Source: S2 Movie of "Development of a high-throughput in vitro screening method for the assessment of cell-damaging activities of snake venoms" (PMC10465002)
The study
The authors expose a monolayer of immortalised human renal proximal tubule cells (RPTEC/TERT1), grown in multi-well plates, to venoms from ten viper and elapid snakes. They use imaging and assays of metabolism and viability to study how the venoms act on cells, then fractionate selected venoms to look for the toxins involved.

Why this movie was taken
It is a close-up time series of cells given 100 µg/mL venom of the Mozambique spitting cobra, Naja mossambica. Cells were incubated with both dyes before venom was added. Blue is Hoechst 33342, a cell-permeable DNA dye that labels nuclei; orange is propidium iodide (PI), a DNA dye that cannot cross an intact plasma membrane and brightens on binding. Single panel, 63X objective, Operetta CLS high-content imager. Stated range 0–15 min, 1 min between images, played at 1 image per second. No clock or scale bar is visible in the frames checked.

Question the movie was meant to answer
What, if anything, changes in the staining and appearance of the cells during exposure to this venom, and when?

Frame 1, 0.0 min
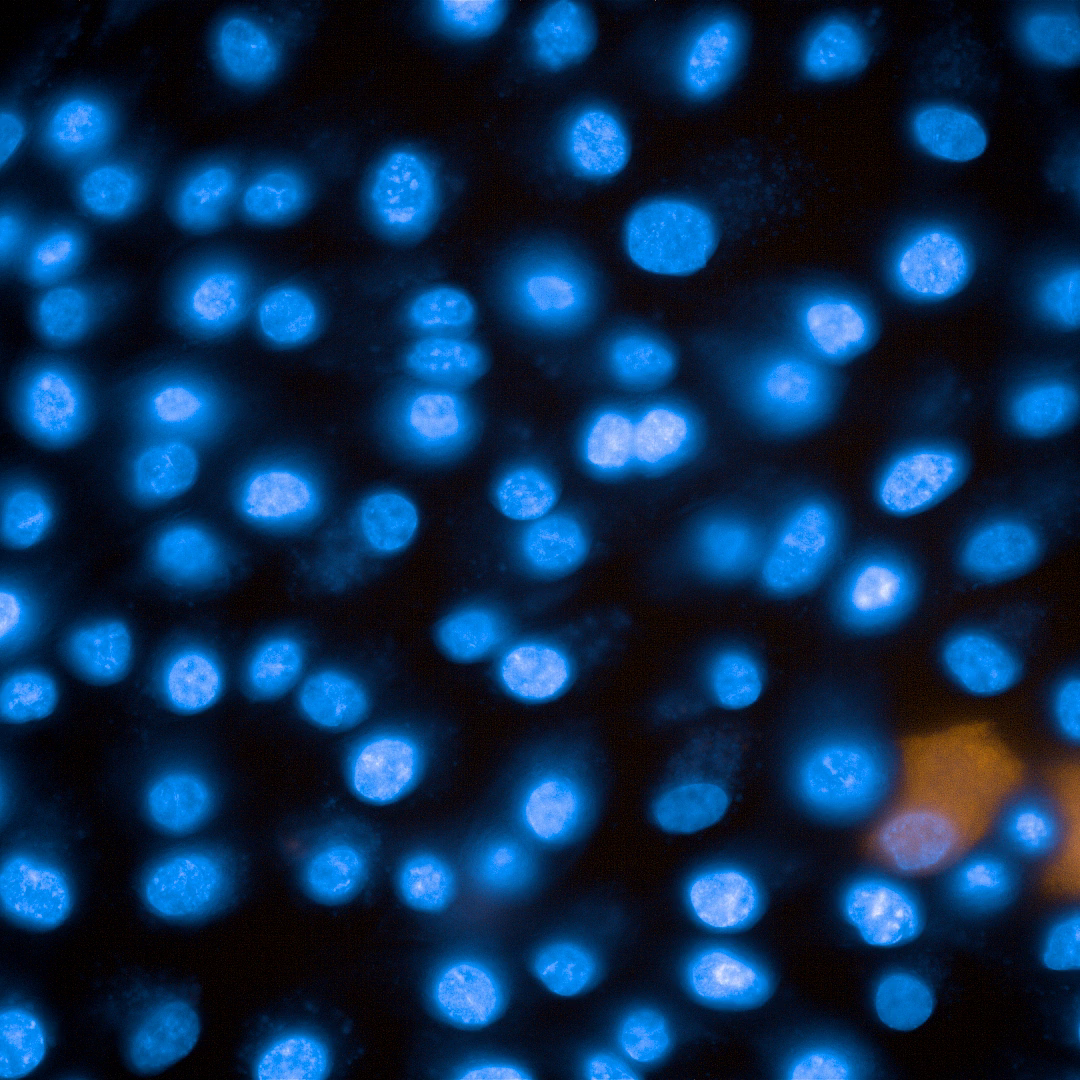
These are human renal proximal tubule cells, grown as an epithelial monolayer whose plasma membranes normally hold ion gradients and keep large or charged solutes out. The experiment tests that barrier. Naja mossambica venom is known from other work to be about 69% three-finger toxins and 27% phospholipases A2 (PMC7472217); cytotoxic three-finger toxins disrupt membranes, phospholipases A2 hydrolyse their phospholipids, and the two can act synergistically (PMC11087757). Hoechst enters every cell and marks DNA, whereas PI can enter only where the membrane has failed, so PI reports loss of integrity rather than a particular death pathway.

At this point nearly all cells still exclude PI. Their nuclei are oval, smooth-edged and finely textured with Hoechst, as expected of interphase chromatin, with no widespread condensation or fragmentation. Nuclei vary in size and brightness, probably reflecting differences in DNA content, compaction and height relative to focus.

One cell is already leaky: PI fills its cytoplasm, probably bound to RNA, while its nucleus is still only weakly stained, and a second PI-positive area lies beside it at the field's edge. Cells that died long before should already have PI-loaded nuclei, so the first cell has probably only just failed. Since the delay after venom addition is unknown, it may be one of the venom's first casualties, though another injury is possible.

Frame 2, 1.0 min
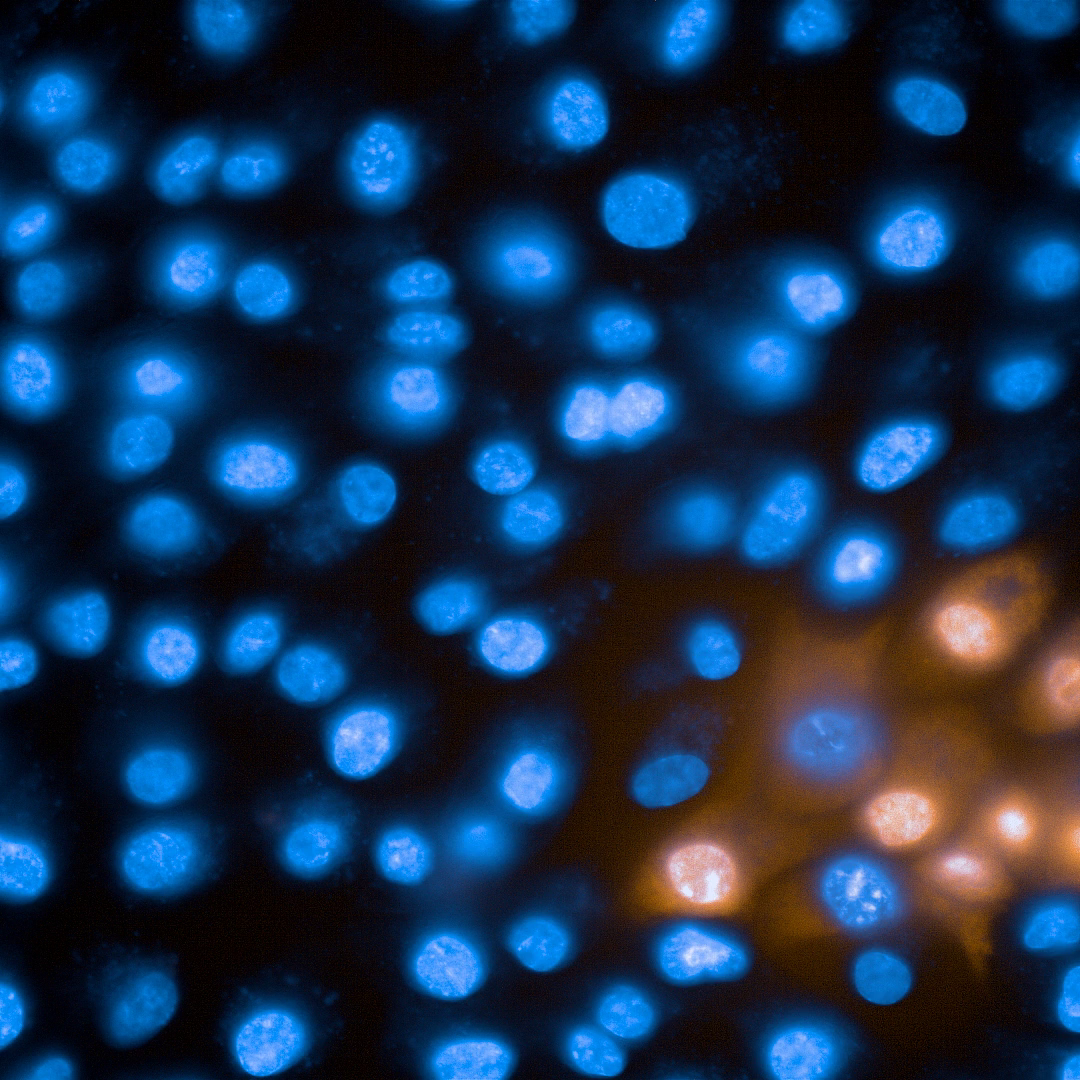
The venom is now breaching cell after cell: within a minute, PI has gone from one or two leaky cells to a cluster of about half a dozen with brightly labelled nuclei, all around the first casualty. The first leaky cell's own nucleus filled only during this minute, as expected of a membrane that had just failed, so it was probably the leading edge of the attack rather than long dead. Such speed fits direct membrane permeabilisation by cytotoxins and phospholipases better than apoptosis, which normally takes hours.

The first cell shows the order of entry: its cytoplasm stained first, and now PI is concentrated in its nucleus while the cytoplasm is dimmer, probably because dye moves onto abundant DNA as RNA and other contents leak or redistribute. A neighbour with PI-stained cytoplasm but a still mostly Hoechst-labelled nucleus appears to be at that earlier stage.

Damage is regional but patchy, with some PI-excluding nuclei among the casualties and nearly all distant cells intact. A local venom gradient could explain this, as could differing cell susceptibility. Most newly stained nuclei remain unfragmented.

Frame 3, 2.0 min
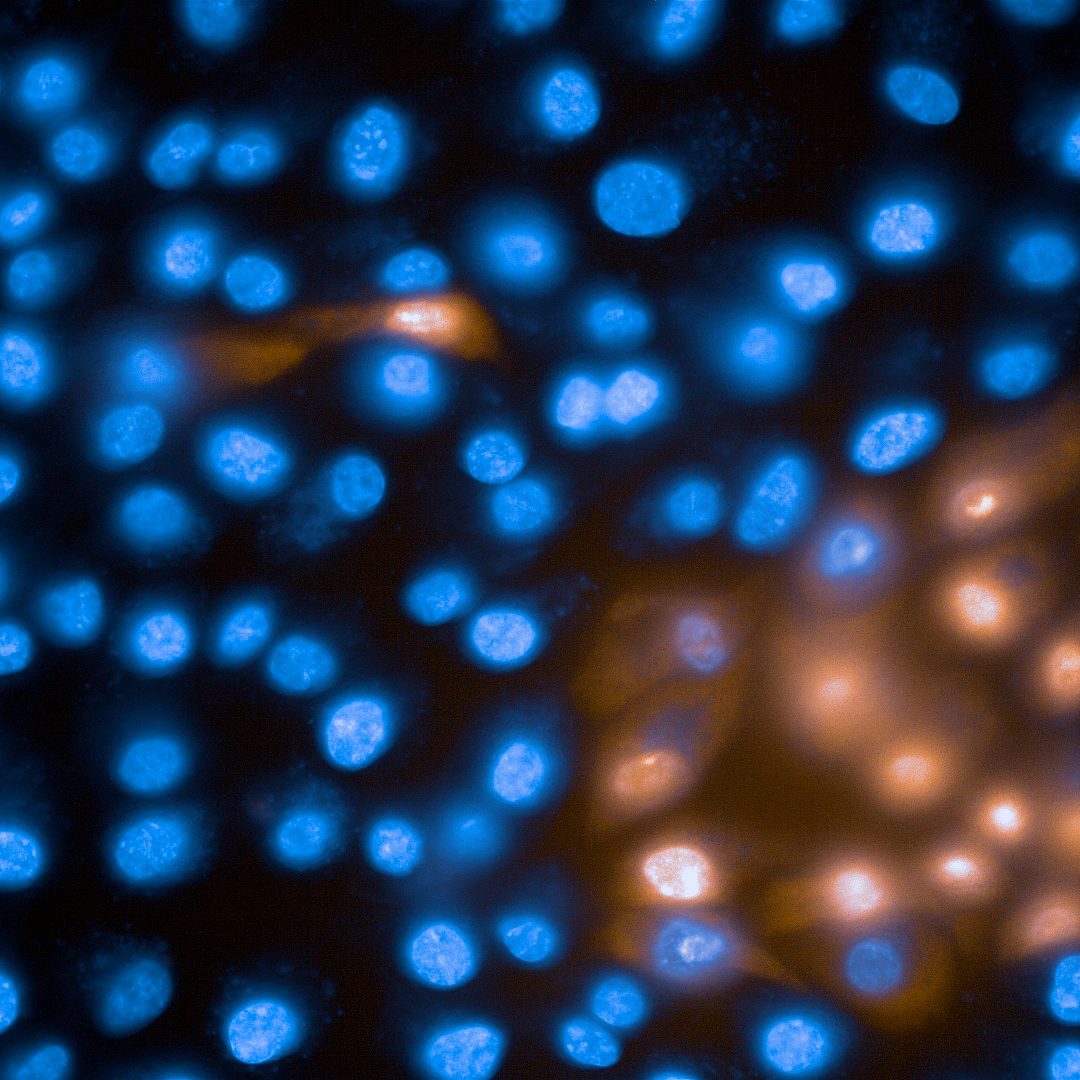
The breach has taken roughly one more row of cells around the first cluster, and the intact-looking cells inside it are losing their barrier too, so they were delayed rather than resistant. The cell that had PI only in its cytoplasm a minute ago now has a PI-filled nucleus, supporting the order proposed earlier. At the cluster's edge, several cells show PI-stained cytoplasm around nuclei still mainly labelled by Hoechst, while one neighbour already has both compartments stained.

A separate, elongated cell far from the cluster has also become leaky, revealing its long process; the stained patch at the far end probably belongs to a neighbour that is starting to leak. A single advancing front cannot explain that; venom is probably present more widely, with local dose and each cell's susceptibility or repair capacity setting the timing.

The layer has also begun to tear. Two leaky cells, including the first casualty, have moved together by about 0.6 of a nuclear diameter relative to intact cells and blurred, opening a cell-free gap between them and their former neighbours. Lost substrate anchorage while tension or cell–cell contacts remain would do this.

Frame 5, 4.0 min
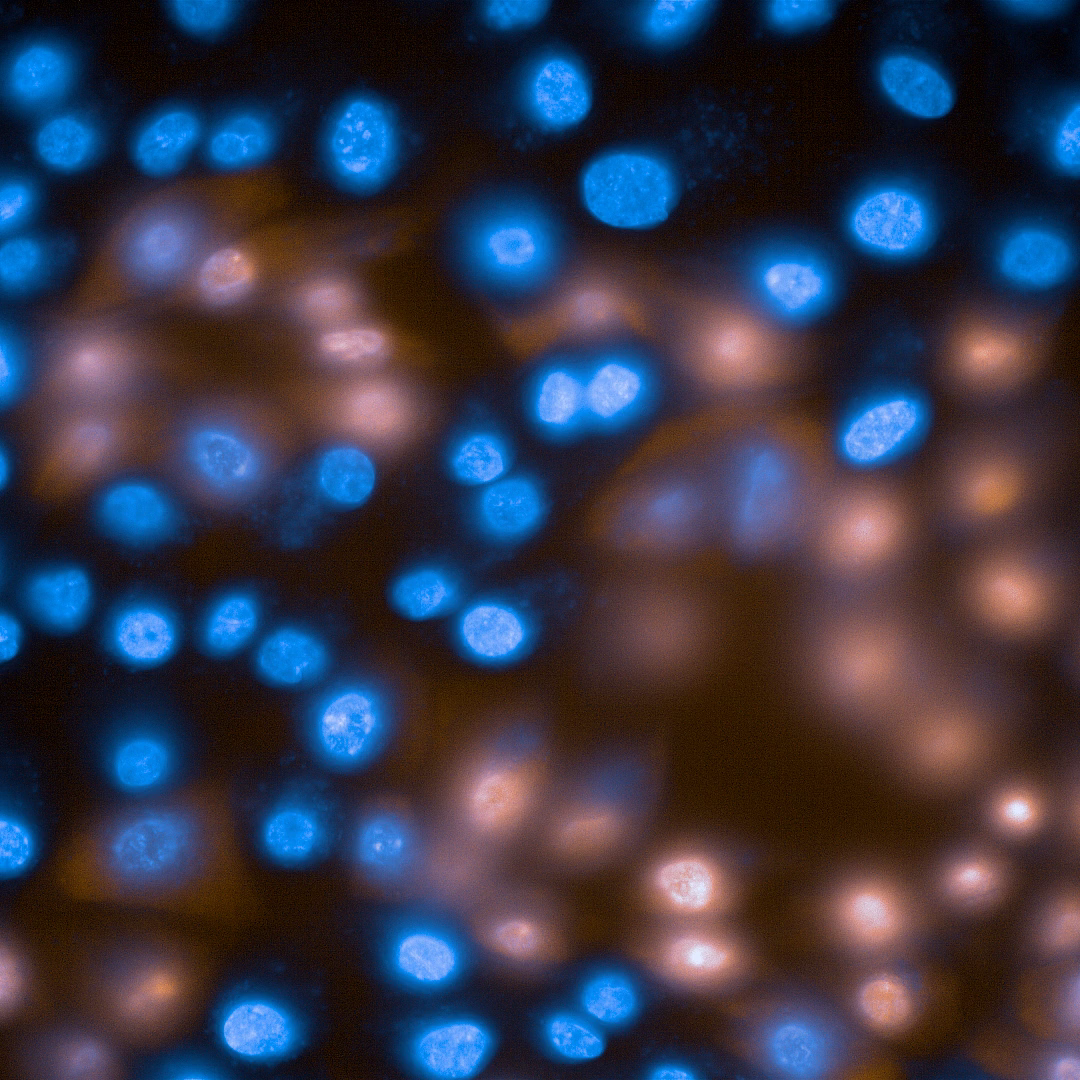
The venom's damage now grows from several separate foci, each recruiting adjacent cells within one to two minutes, and nearly 40% of cells have failed. The isolated leaky cell has become the centre of a second cluster: its immediate neighbours first showed PI-stained cytoplasm, and now most of their nuclei are labelled. New foci have opened elsewhere, including one near the opposite edge of the monolayer.

With venom probably widespread, this clustering suggests that one cell's failure sensitises the next. Lost junctions might expose basolateral membrane to toxin, or lysolipids and fatty acids made by phospholipase A2 might act locally; patchy dose remains possible.

In the second cluster, several leaky cells' nuclei shifted together, some by more than a nuclear diameter, while PI-excluding neighbours kept their spacing. This strengthens the case for lost anchorage or retraction. Many leaky nuclei are too blurred to size, but one in the first cluster that has stayed largely in focus has lost about a third of its area since 1 min, so nuclear contraction accompanies failure at least there. Many cells, including a close pair of nuclei among casualties, still exclude PI.

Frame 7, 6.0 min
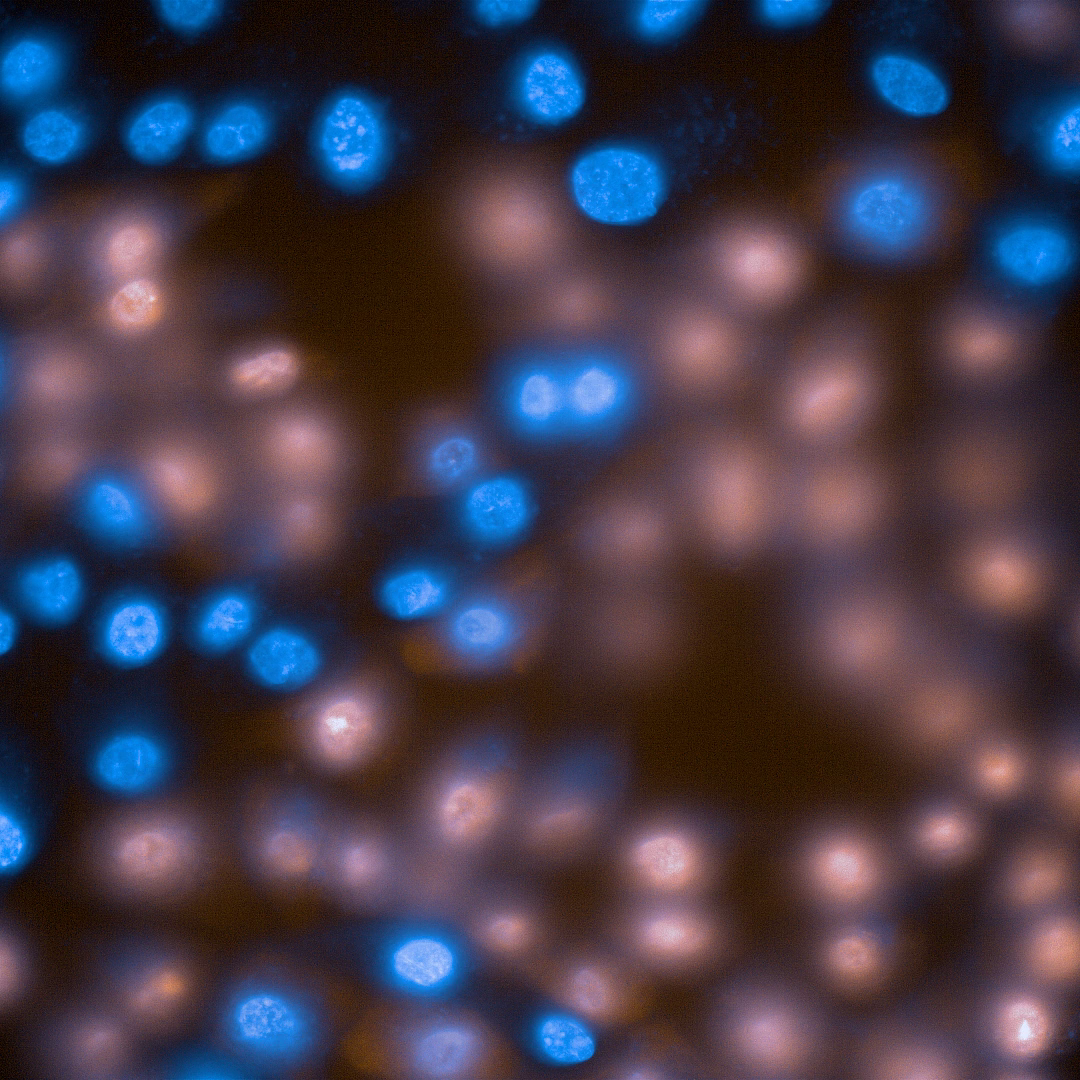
The separate foci of venom damage are now merging, and about 60% of the cells in view have lost their barrier. Several nuclei that excluded PI at 4 min have filled since, usually within one to two minutes of PI appearing in the cytoplasm. Their Hoechst signal fades as PI arrives, probably through energy transfer or competition for DNA rather than DNA loss; intact nuclei keep their brightness, so bleaching is not the cause. The earlier cytoplasmic PI has largely faded, consistent with contents leaking out.

In the first distant cluster, leaky cells' nuclei slid together by more than a nuclear diameter, widening a gap, while intact neighbours stayed put. In-focus nuclei there keep chromatin texture and do not break up, but one is about a third smaller than when intact. The cells are probably detaching or retracting, with their nuclei contracting rather than fragmenting.

The close pair of nuclei still excludes PI despite leaky neighbours, so proximity alone does not cause failure; susceptibility or repair must matter too. A largely intact row persists along one edge, though a nearby cell now shows faint cytoplasmic PI.

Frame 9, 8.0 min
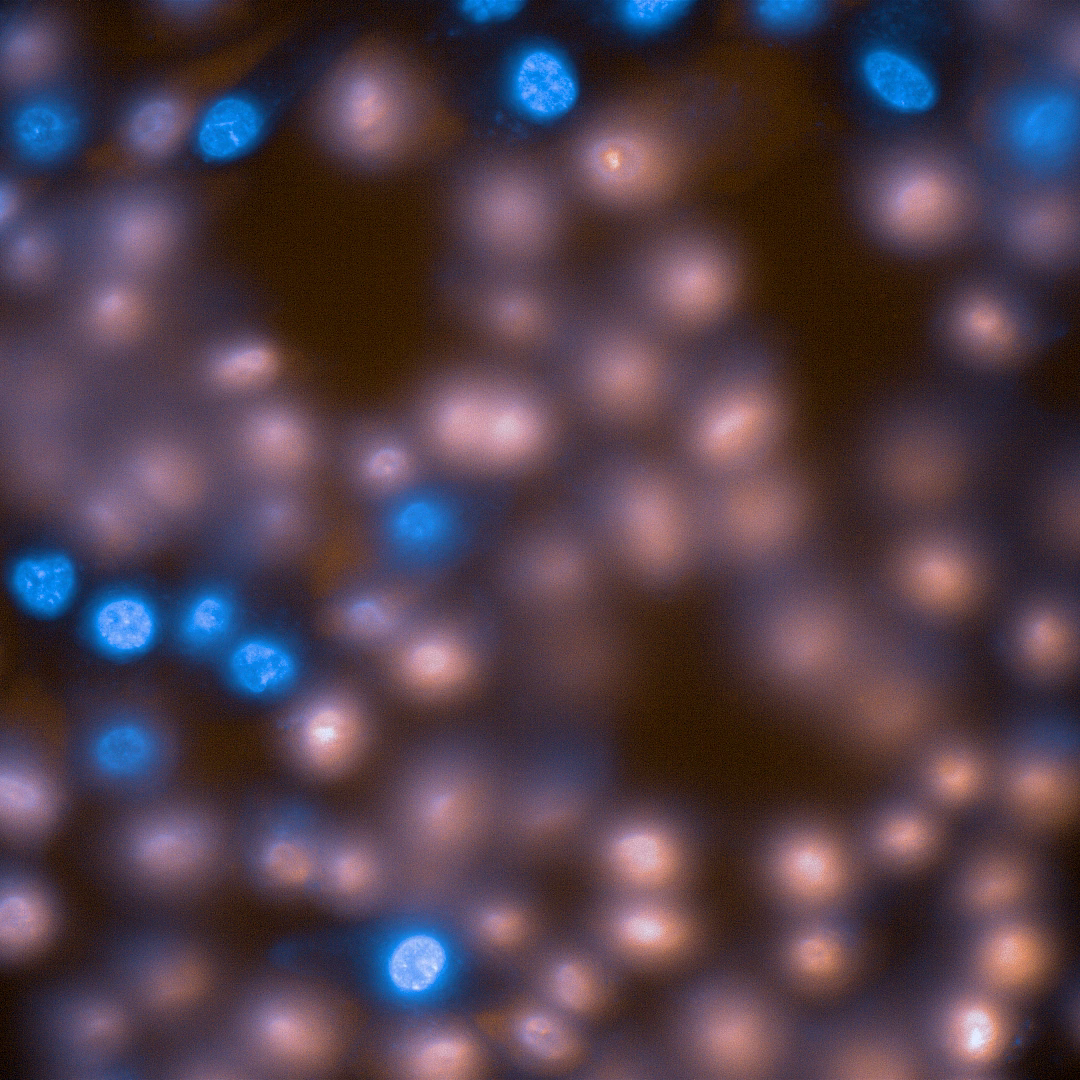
The venom has now breached roughly four-fifths of the cells in view. The close pair was only delayed: both nuclei took up PI and lost Hoechst brightness together by 7 min, and were strongly PI-labelled by 8 min. That synchrony suggests a shared cytoplasm, perhaps one binucleate cell.

The formerly intact row is also failing. Two of its large cells filled with cytoplasmic PI at 7 min, and their nuclei contracted sharply in the same minute, one losing more than half its outlined area and the other about 40%, before PI labelled them by 8 min. One first showed a bright PI spot inside its nucleus, probably an RNA-rich nucleolus. Elsewhere, two nuclei in a row still excluding PI are about a fifth to a quarter smaller than at 7 min, so contraction may start before gross leakage.

The central leaky cells shifted together by about a nuclear diameter, widening a gap behind them. One PI-excluding cell moved with them and blurred, while intact cells elsewhere barely moved. The monolayer is therefore probably losing substrate anchorage while its cells remain attached to one another, so a retracting sheet can pull survivors along. About fifteen cells still exclude PI.

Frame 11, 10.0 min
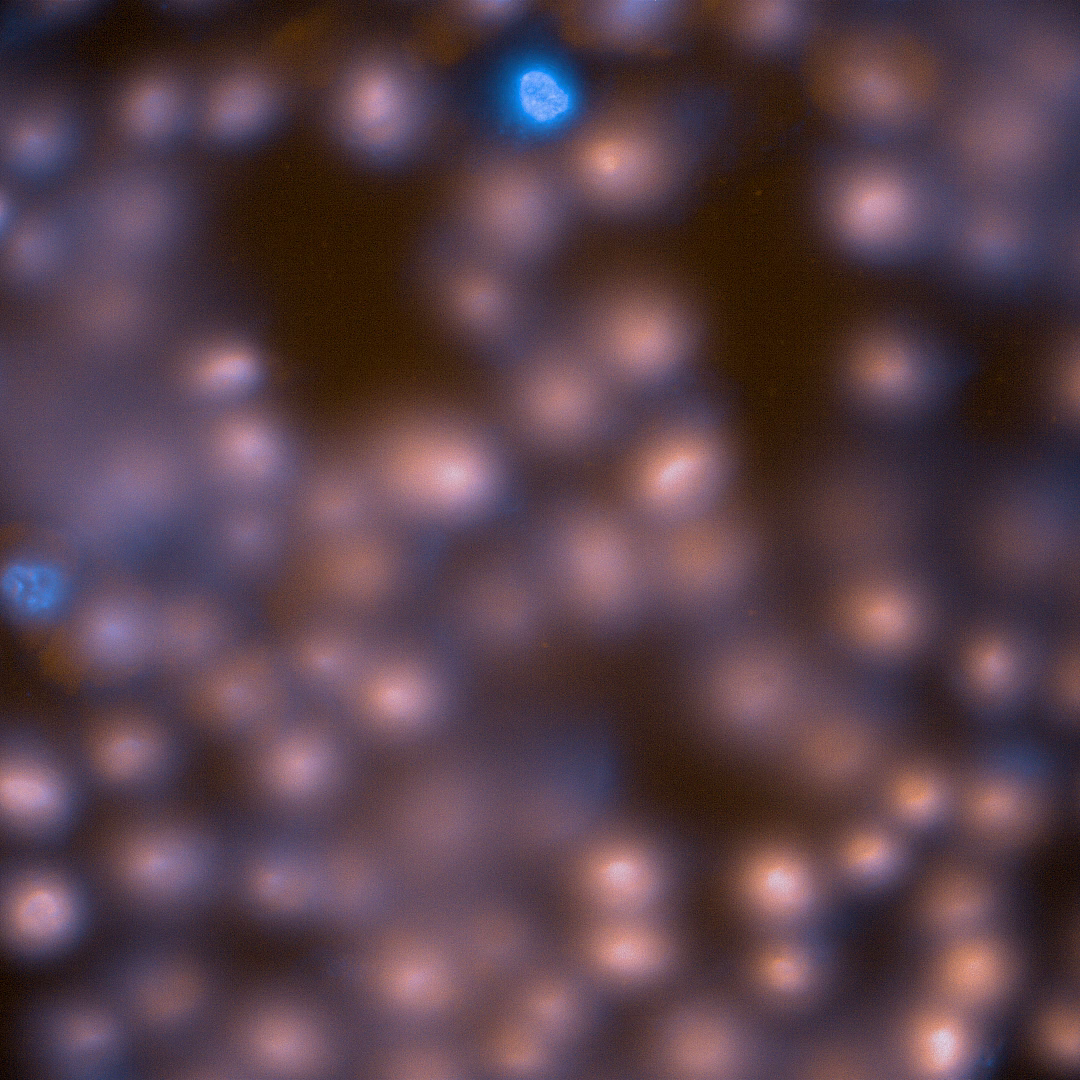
The venom has almost completed its breach of the monolayer: of about fifteen cells that still excluded PI at 8 min, only one clearly does now, so survival until 8 min mostly meant delay. The second surviving row, in which two nuclei had already contracted, failed from that inner end toward the field's edge: those two were leaking by 9 min and the next by 10 min. This order is consistent with neighbour sensitisation or a local dose gradient. Its outermost cell is now failing, with PI in the cytoplasm around a dimming, smaller Hoechst-stained nucleus. An isolated survivor and the one dragged along by the sheet also took up PI.

The last PI-excluding nucleus has lost about 30% of its area within a minute and become indented while remaining in focus. As in the row, contraction precedes visible PI entry. Small ions may already be crossing the membrane; cobra cytotoxins raise intracellular calcium and cause contracture in heart muscle cells (PMC10253216), but calcium is not measured here.

Formerly sharp nuclei blurred within one to two minutes of failing while the survivor stayed sharp, suggesting that dying cells swell or lift. Leaky cells in the sheet kept moving together, some by about a nuclear diameter, but several near the survivor stayed anchored.

